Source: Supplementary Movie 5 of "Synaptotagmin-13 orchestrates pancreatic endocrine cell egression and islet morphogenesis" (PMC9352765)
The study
The authors ask what Syt13, an atypical member of a family of membrane-trafficking proteins, does as hormone-producing cells form in the pancreas. They use mouse knockouts, single-cell RNA data and cultured cells, including MDCK, a dog kidney epithelial line.

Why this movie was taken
It is part of the tests of a link between Syt13 and microtubules. Live MDCK cells overexpress Syt13 fused to the fluorescent protein Venus, which marks Syt13-containing vesicles. Three panels, left to right: control (DMSO in the matching quantification), nocodazole (a drug that destabilises microtubules), and washout (nocodazole added, then removed). Drug dose and treatment times for this movie are not given. The image appears to be inverted greyscale, so dark means Venus signal. Leica SP5 confocal, one frame every 3 s; the printed clock runs from 00m00s to 01m27s. Scale bars 10 µm, drawn at different lengths, so the panels differ in magnification.

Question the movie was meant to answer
How do the number and movement of Syt13-containing vesicles compare among the three conditions?

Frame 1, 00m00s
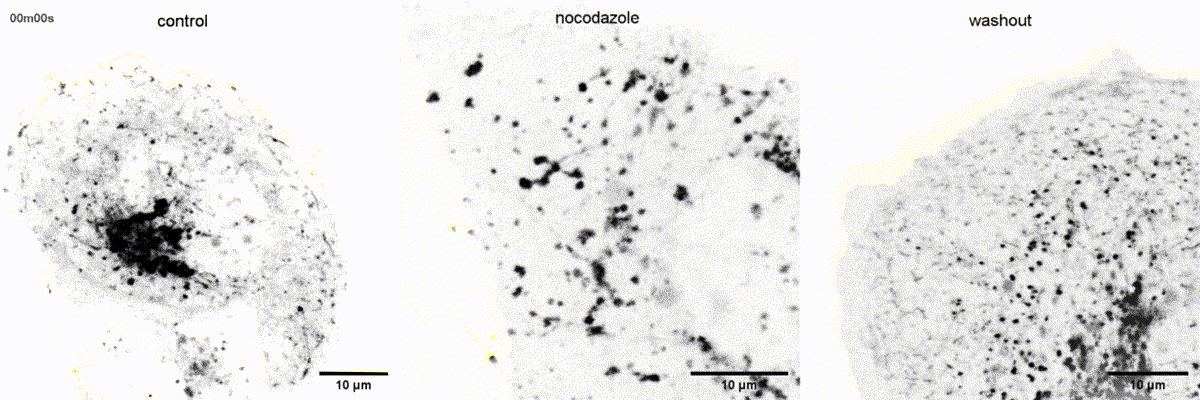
These MDCK cells carry Syt13-Venus on membrane compartments whose dependence on microtubules is being tested. In animal cells generally, dynein hauls carriers inward toward the Golgi and centrosome, most kinesins carry them outward, and the microtubule array thereby sets both where they sit and how far they run. Nocodazole removes the tracks by favouring tubulin disassembly, and washout lets them regrow.

The control cell holds most of its Syt13 in one dense mass beside a pale oval that is probably the nucleus, with small puncta and short threads reaching the cell edge. The mass could be Golgi, recycling endosomes or lysosomes; another movie of this study shows that some Syt13 puncta in MDCK cells carry LysoTracker. In nocodazole, Syt13 instead sits in coarse, scattered clumps and short chains with no single dominant centre in view, as expected if inward transport fails and central membranes disperse. The narrower field may hide one, because a group of puncta beside the probable nucleus runs out of view. The washout cell has many separate puncta, fine thread-like signal toward its margin and a dense interior accumulation, suggesting that organisation is at least partly restored; microtubules themselves are unlabelled, so their regrowth is inferred.

One frame cannot show movement, and raw counts across single cells at different magnifications are not directly comparable. Overexpression may also enlarge the Syt13 pool.

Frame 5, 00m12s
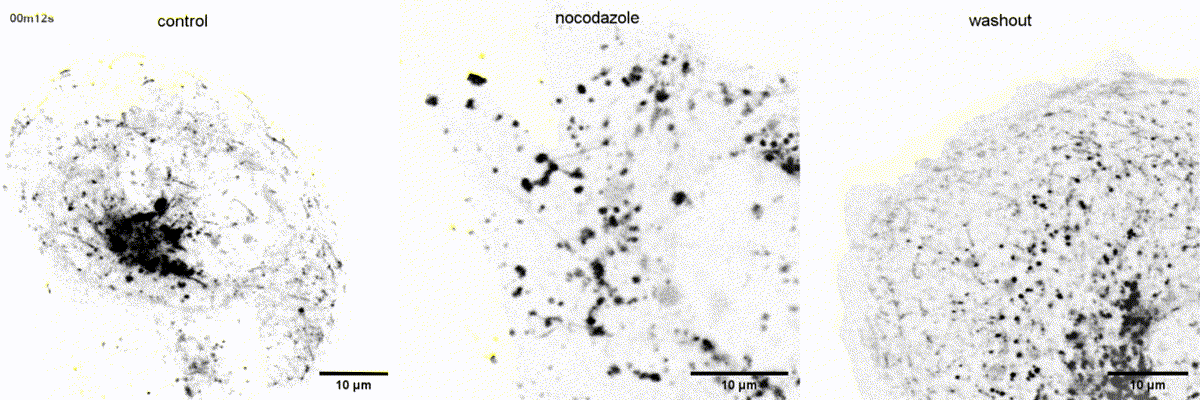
Over these 12 seconds, Syt13 carriers split into a restless population and a nearly static one, and nocodazole mostly leaves the static kind. In the control cell, the central Syt13 pool keeps its shape while fine puncta and threads around it change arrangement from frame to frame. Motor-driven carriers in animal cells often cover about 1 µm per second, so one could move several micrometres between 3 s samples; the threads may be tubular carriers or vesicles smeared by scanning.

In nocodazole, about three quarters of the bright puncta keep their places within 0.4 µm and the branched chain reshapes only slightly, as expected for cargo without tracks. The exception is a large clump just beyond the visible cell border, which shifts about 1 µm and turns. The brief comb-like edges are scan jitter, not vesicle motion.

The washout cell is more restless: only about half of its bright puncta are still in place after 12 s, no more than in the control cell, and most threads between them and toward the margin change within a frame or two. Rapid rearrangement has probably resumed on regrown tracks, while the puncta that stay may be tethered or less often engaged by motors.

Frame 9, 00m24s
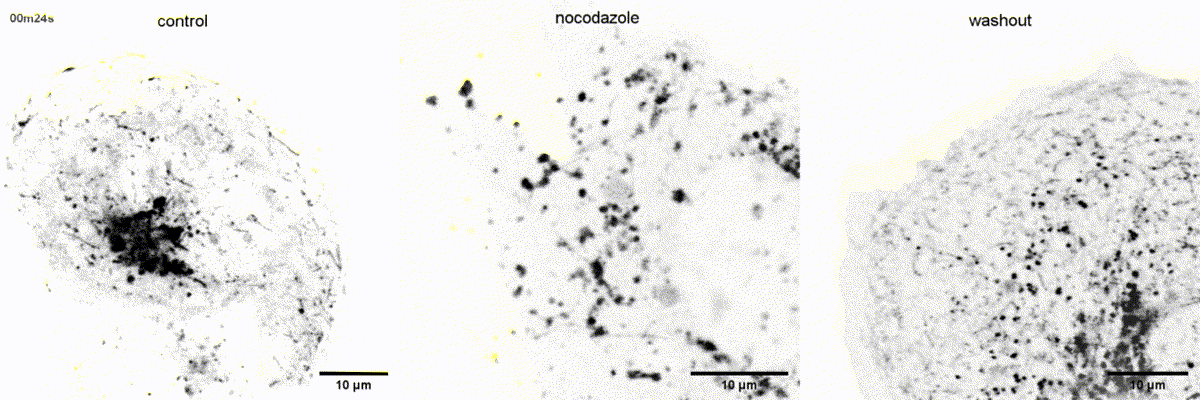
In the washout cell, Syt13 membrane now forms tubules that last long enough to rule out scan smear for at least some of the threads. One straight process links a cluster toward the dense interior pool for roughly 9 s before shortening, and another persists beside the pale, probably nuclear, region. In other cells, kinesins or dynein draw such tubules from endosomes along microtubules, so regrown tracks probably carry these. Roughly two thirds of the bright round puncta hold their places, with only small local shifts.

Nocodazole cargo remains largely fixed, including the branched chain. The peripheral clump is again the exception: it creeps about 1.5 µm over 12 s toward a smaller neighbour and turns upright, far slower than a typical motor run. Because it lies just beyond the visible cell border, it may be in a thin protrusion or outside the cell, where cell-edge movement, actin forces or diffusion could move it.

The control cell keeps its compact pool while peripheral rods and threads rearrange every frame, too fast to track individually at 3 s.

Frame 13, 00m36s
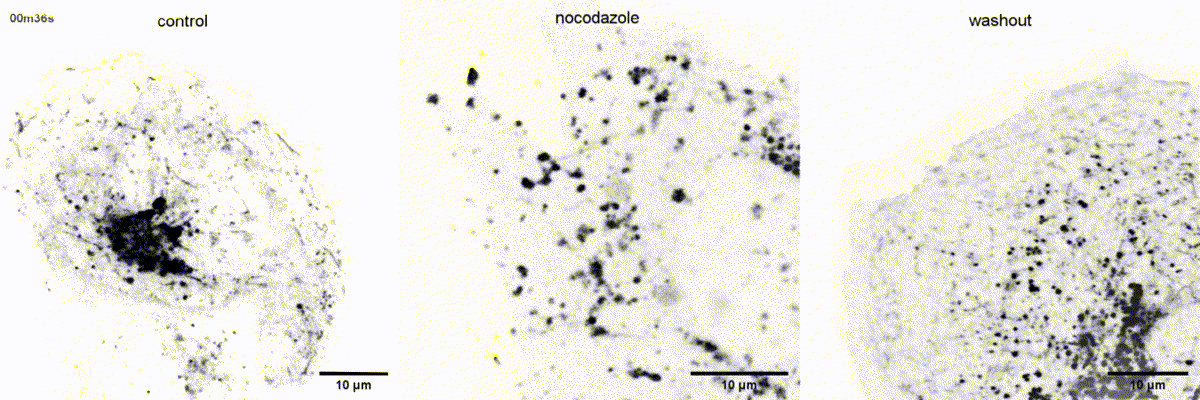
The washout cell is exchanging or rearranging Syt13 membrane around its dense interior pool, not just shuttling threads past it. A round punctum beside the pool's tip is no longer separate by 27 s, as the tip broadens and then bends into a hook. It may have docked or fused, although it could also have left the focal plane. Farther out, a compact cluster opens into a curve and then into two neighbouring puncta, through either fission or the separation of vesicles that were only touching. Many round puncta still make only short moves. Fainter marginal threads late on could reflect focus, so they do not establish fewer carriers.

In nocodazole, the peripheral clump reverses. After coming within about 1.4 µm of its smaller neighbour at 27 s, it backs away to about 2.7 µm by 36 s, while the neighbour hardly moves. The two were already separate at the start, so this is an approach and retreat, not a splitting. Such a reversal suits loose attachment or drift; the other clumps barely move. The control cell keeps its central pool while its outer carriers rearrange.

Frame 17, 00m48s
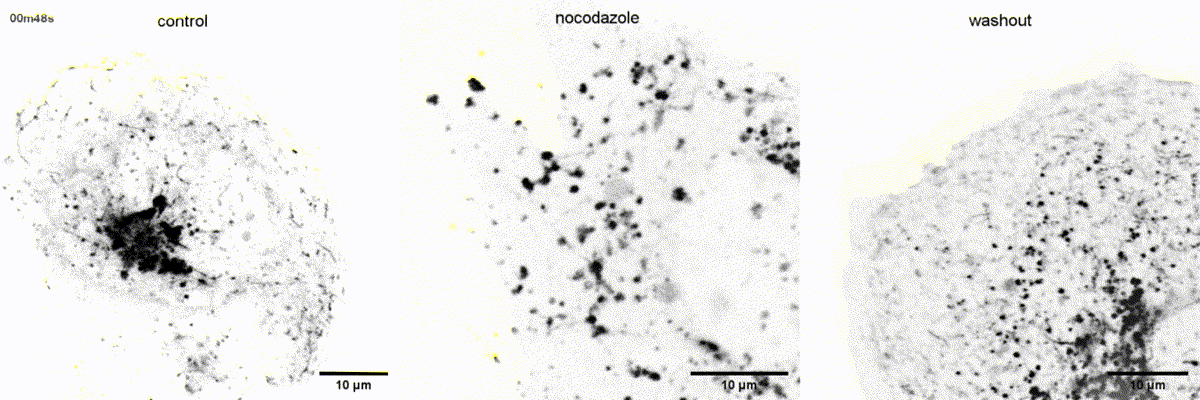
The washout cell keeps remodelling its central Syt13 membrane. The hooked tip of the dense pool straightens over about 9 s, and by 48s a rounded knob sits on a narrow, paler neck. This weakens my fusion reading: the earlier punctum may only have docked, although a new bud or a focus change would look similar. Farther out, a compact clump loosens into separate puncta. A fine process repeatedly appears on the same outward side of a smaller interior cluster, ending as a straight thread about 3 µm long. Motors pulling membrane along a regrown microtubule probably explain this, while most round puncta only jiggle locally.

In nocodazole, the peripheral clump turns from upright to flat while its centre shifts about 1 µm back inward. Reversing its earlier outward creep fits wobble on a loose attachment or local actin forces better than a motor run. The branched chain bends slightly, and most other clumps hold their places.

The control pool persists while its outer threads and puncta again rearrange.

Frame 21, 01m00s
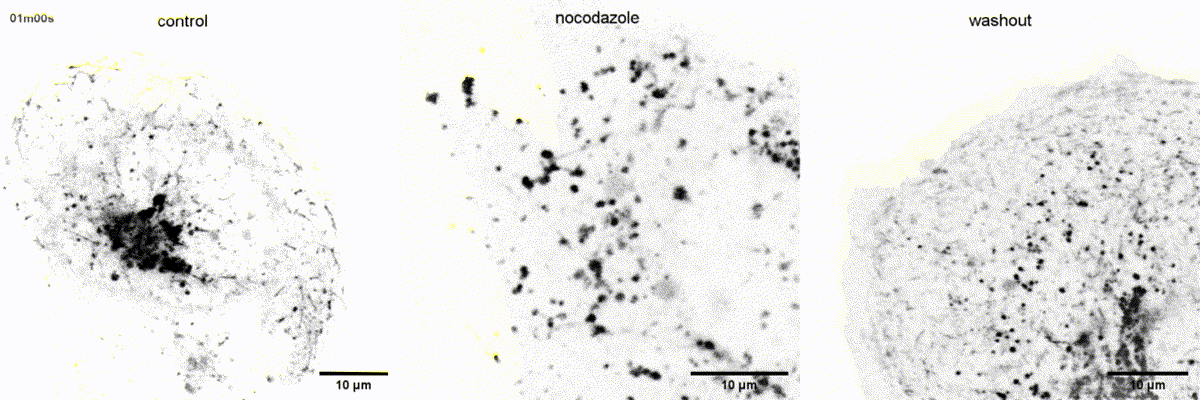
The washout cell completes a separation at its central Syt13 pool. The rounded knob loses its neck by about 54s and then stays nearly in place as a free punctum, roughly 2 µm centre to centre from the remaining tip. Membrane fission or the release of a docked vesicle would both produce this, and without sustained outward travel there is no sign that a motor has carried it off. The fine process on the smaller interior cluster now lasts the whole 12 s, lengthens to about 4–5 µm and bends at its outer end. Such persistence favours a real tubule, probably extended along a microtubule and anchored there. A nearby clump opens into a short row of puncta, while most others only jiggle.

In nocodazole, the peripheral clump comes back against its smaller neighbour: the two meet at about 54s and still look joined, upright, at 60s. Its back-and-forth path, about 1 µm each way, suits loose attachment or drift better than a motor run, though contact alone does not show a tether. The branched chain stays put. The control cell keeps its central pool, with some reshaping at the edge, while its outer rods and threads keep rearranging.

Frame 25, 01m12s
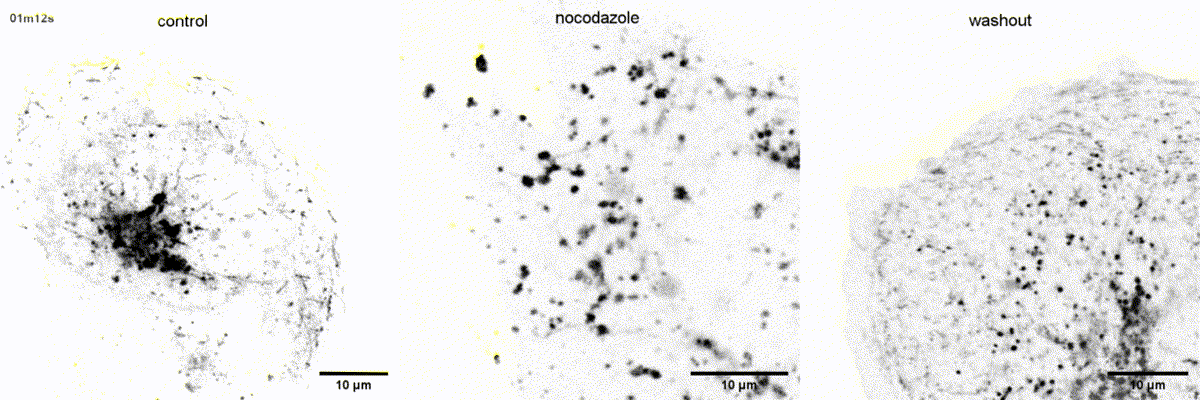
The washout cell brings its pool and the freed Syt13 punctum back into contact. By 66s the pool's tip has narrowed and reached out to the punctum, which has hardly moved, and the two still form one upright column at 72s. The reunion favours a docked, separate vesicle over a completed fission, although refusion is possible. About half of the bright round puncta stay in place, much as in the control cell, amid changing marginal threads.

In nocodazole, the peripheral clump makes a sustained directed move. It leaves its smaller neighbour and travels about 2.5 µm outward over 12 s, at a fairly even 0.2 µm per second. The pace is slower than typical motor runs, though a drug-resistant microtubule or actin-myosin pulling could produce it. Because the clump lies beyond the visible cell border, it may instead be in a thin protrusion or outside the cell, drifting. Another peripheral clump shifts less than 1 µm.

The branched chain stays put, as does a faint thread joining it to a distant punctum, perhaps a static membrane tubule. Most other cargo only wobbles. The control pool persists while thin threads around it and at the edge rearrange.

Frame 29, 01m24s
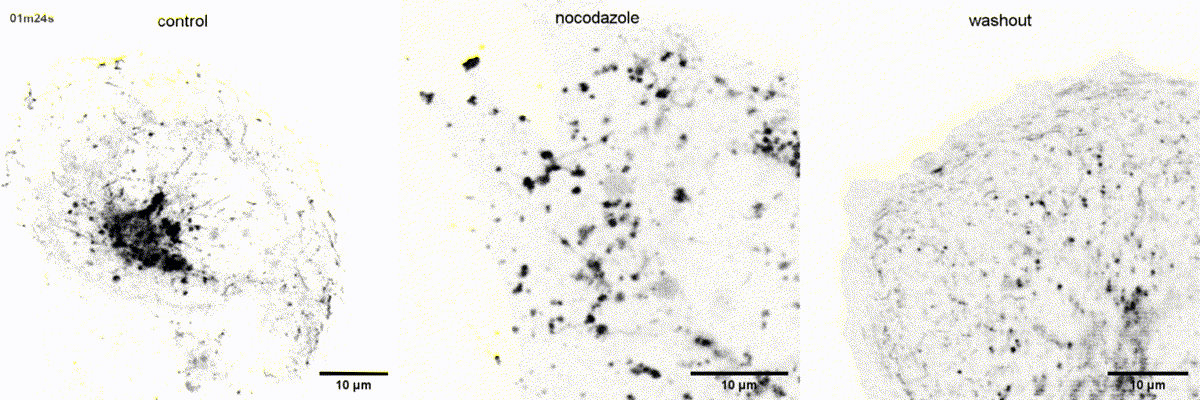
The washout cell draws out another Syt13 thread. Toward the margin from the dense pool, a compact streak about 2 µm long extends its outer end by about 1.5 µm over 9 s, while fainter signal joins its inner end to a punctum, giving a gently curved thread of roughly 7 µm that fades by 84s. The outer end advances at only 0.15–0.2 µm per second, so slow pulling of a tubule along a regrown microtubule is possible, but carriers lining up or a thread coming into focus could mimic it. The process on the smaller interior cluster persists. At 78s the pool's upright tip collapses sideways and leaves the punctum it had been touching behind, separate again and almost where it was, so a docked vesicle remains the better reading. From 78s puncta and pool dim together while marginal threads stay clear, which suggests a focus change rather than vesicle loss.

In nocodazole, the peripheral clump stops moving outward and drifts about 1 µm sideways while rotating, which favours drift or loose attachment. Another peripheral clump swings out by less than 1 µm and returns. The branched chain barely changes. The control pool persists amid shifting peripheral threads, so the contrast in mobility holds.

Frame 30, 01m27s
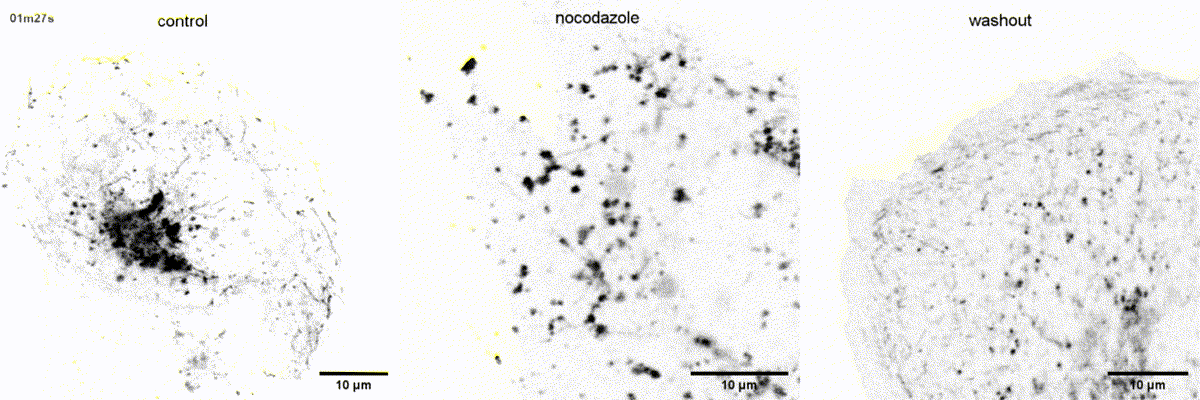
The washout cell no longer shows one unbroken Syt13 thread near its dense pool. An outer streak about 3 µm long is clear and its end lies farther toward the margin, but a gap separates it from a row of beads leading back to the inner punctum, some 8–9 µm along the same line. The tubule may have divided with its outer piece moving on, its middle may have slipped from focus, or these may always have been separate carriers on one track. The pool's knobby tip holds position as the cell dims further.

In nocodazole, the peripheral clump shifts about 0.3 µm in 3 s, close to its usual slow pace, and the branched chain is unchanged, while the control cell again rearranges its edge threads around a stable pool.

Overall, nocodazole leaves Syt13 carriers more stationary and more scattered than in the control cell, as expected if microtubules move and gather them. After washout, the puncta and threads outside the pool are about as restless as in control. Vesicle number needs matched fields and many cells.

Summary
Syt13-Venus carriers appear to depend on microtubules both for rapid rearrangement and for gathering in one central pool. Microtubules are unlabelled and each condition is one cell, so this rests on the response to nocodazole.

The control cell keeps a dense pool beside its probable nucleus from 00m00s to 01m27s, while fine rods and threads around it and at the cell edge rearrange in nearly every 3 s frame.

In nocodazole, Syt13 stays in coarse, scattered clumps, and the branched chain hardly shifts. One peripheral clump travelled about 12 µm in looping, back-and-forth paths, including about 2.5 µm outward between 01m00s and 01m12s, yet ended within 1 µm of its start. It lies beyond the visible cell border, so drift or loose attachment fits better than transport.

The washout cell has both a dense interior accumulation and many round puncta. A knob separated from its pool by about 00m54s, was touched again by the pool's tip from about 01m06s, and was left behind when the tip collapsed at 01m18s, more like a docked vesicle than a completed fission. Fine processes persisted for 9 s or more, probably tubules held along regrown microtubules.

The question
The movie answers the question partly. Movement is the clearer half. Over 12 s, about 78% of bright puncta outside the pools are still found within 0.4 µm of their place in nocodazole, against about 55% in both control and washout; dimmer puncta show the same order. Mobility in this washout cell therefore looks like control by this measure, although focus changes also make puncta disappear and 3 s sampling prevents reliable tracking of the fastest carriers.

Number is not settled. Objects in nocodazole are coarser, with a median area about twice that of the other two cells. Their density outside the pools ranges from about a third lower than control to equal, depending on how they are detected. The control pool cannot be resolved into vesicles, and fields and magnifications differ. Dimming of the washout cell from 01m18s is probably focus drift, and the control cell also dims gradually by about 30%, perhaps through bleaching; neither is evidence of vesicle loss.

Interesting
1. Washout restores restlessness to about the control level, yet many bright round puncta remain spread outside the pool. Movement may recover before central gathering, or this cell may simply be flatter. Confidence is low. Some puncta may be lysosomes, since Supplementary Movie 6 shows LysoTracker on some Syt13 vesicles, and threads may be recycling carriers. Following one cell through drug and washout with Rab11, LysoTracker and labelled tubulin would test this.

2. In nocodazole, Syt13 clumps form lasting chains, and a faint thread appears to join one to a distant punctum almost throughout. Without motor pulling, tubules may fail to divide, or vesicles may simply stick together. Confidence is low to moderate. Super-resolution or correlative electron microscopy would show continuity; bleaching one clump would test exchange. Near-endogenous expression would exclude overexpression clustering.

3. Threads near the washout cell's margin tend to run parallel to it throughout the movie, whereas deeper ones show no such preference. Carriers may follow microtubules curving beneath the edge, or membrane folds or actin bundles there may carry the label. The alignment is moderate but consistent; because it is present from the first frame, it does not report regrowth during the movie. Volumetric imaging with tubulin and actin labels would distinguish these.

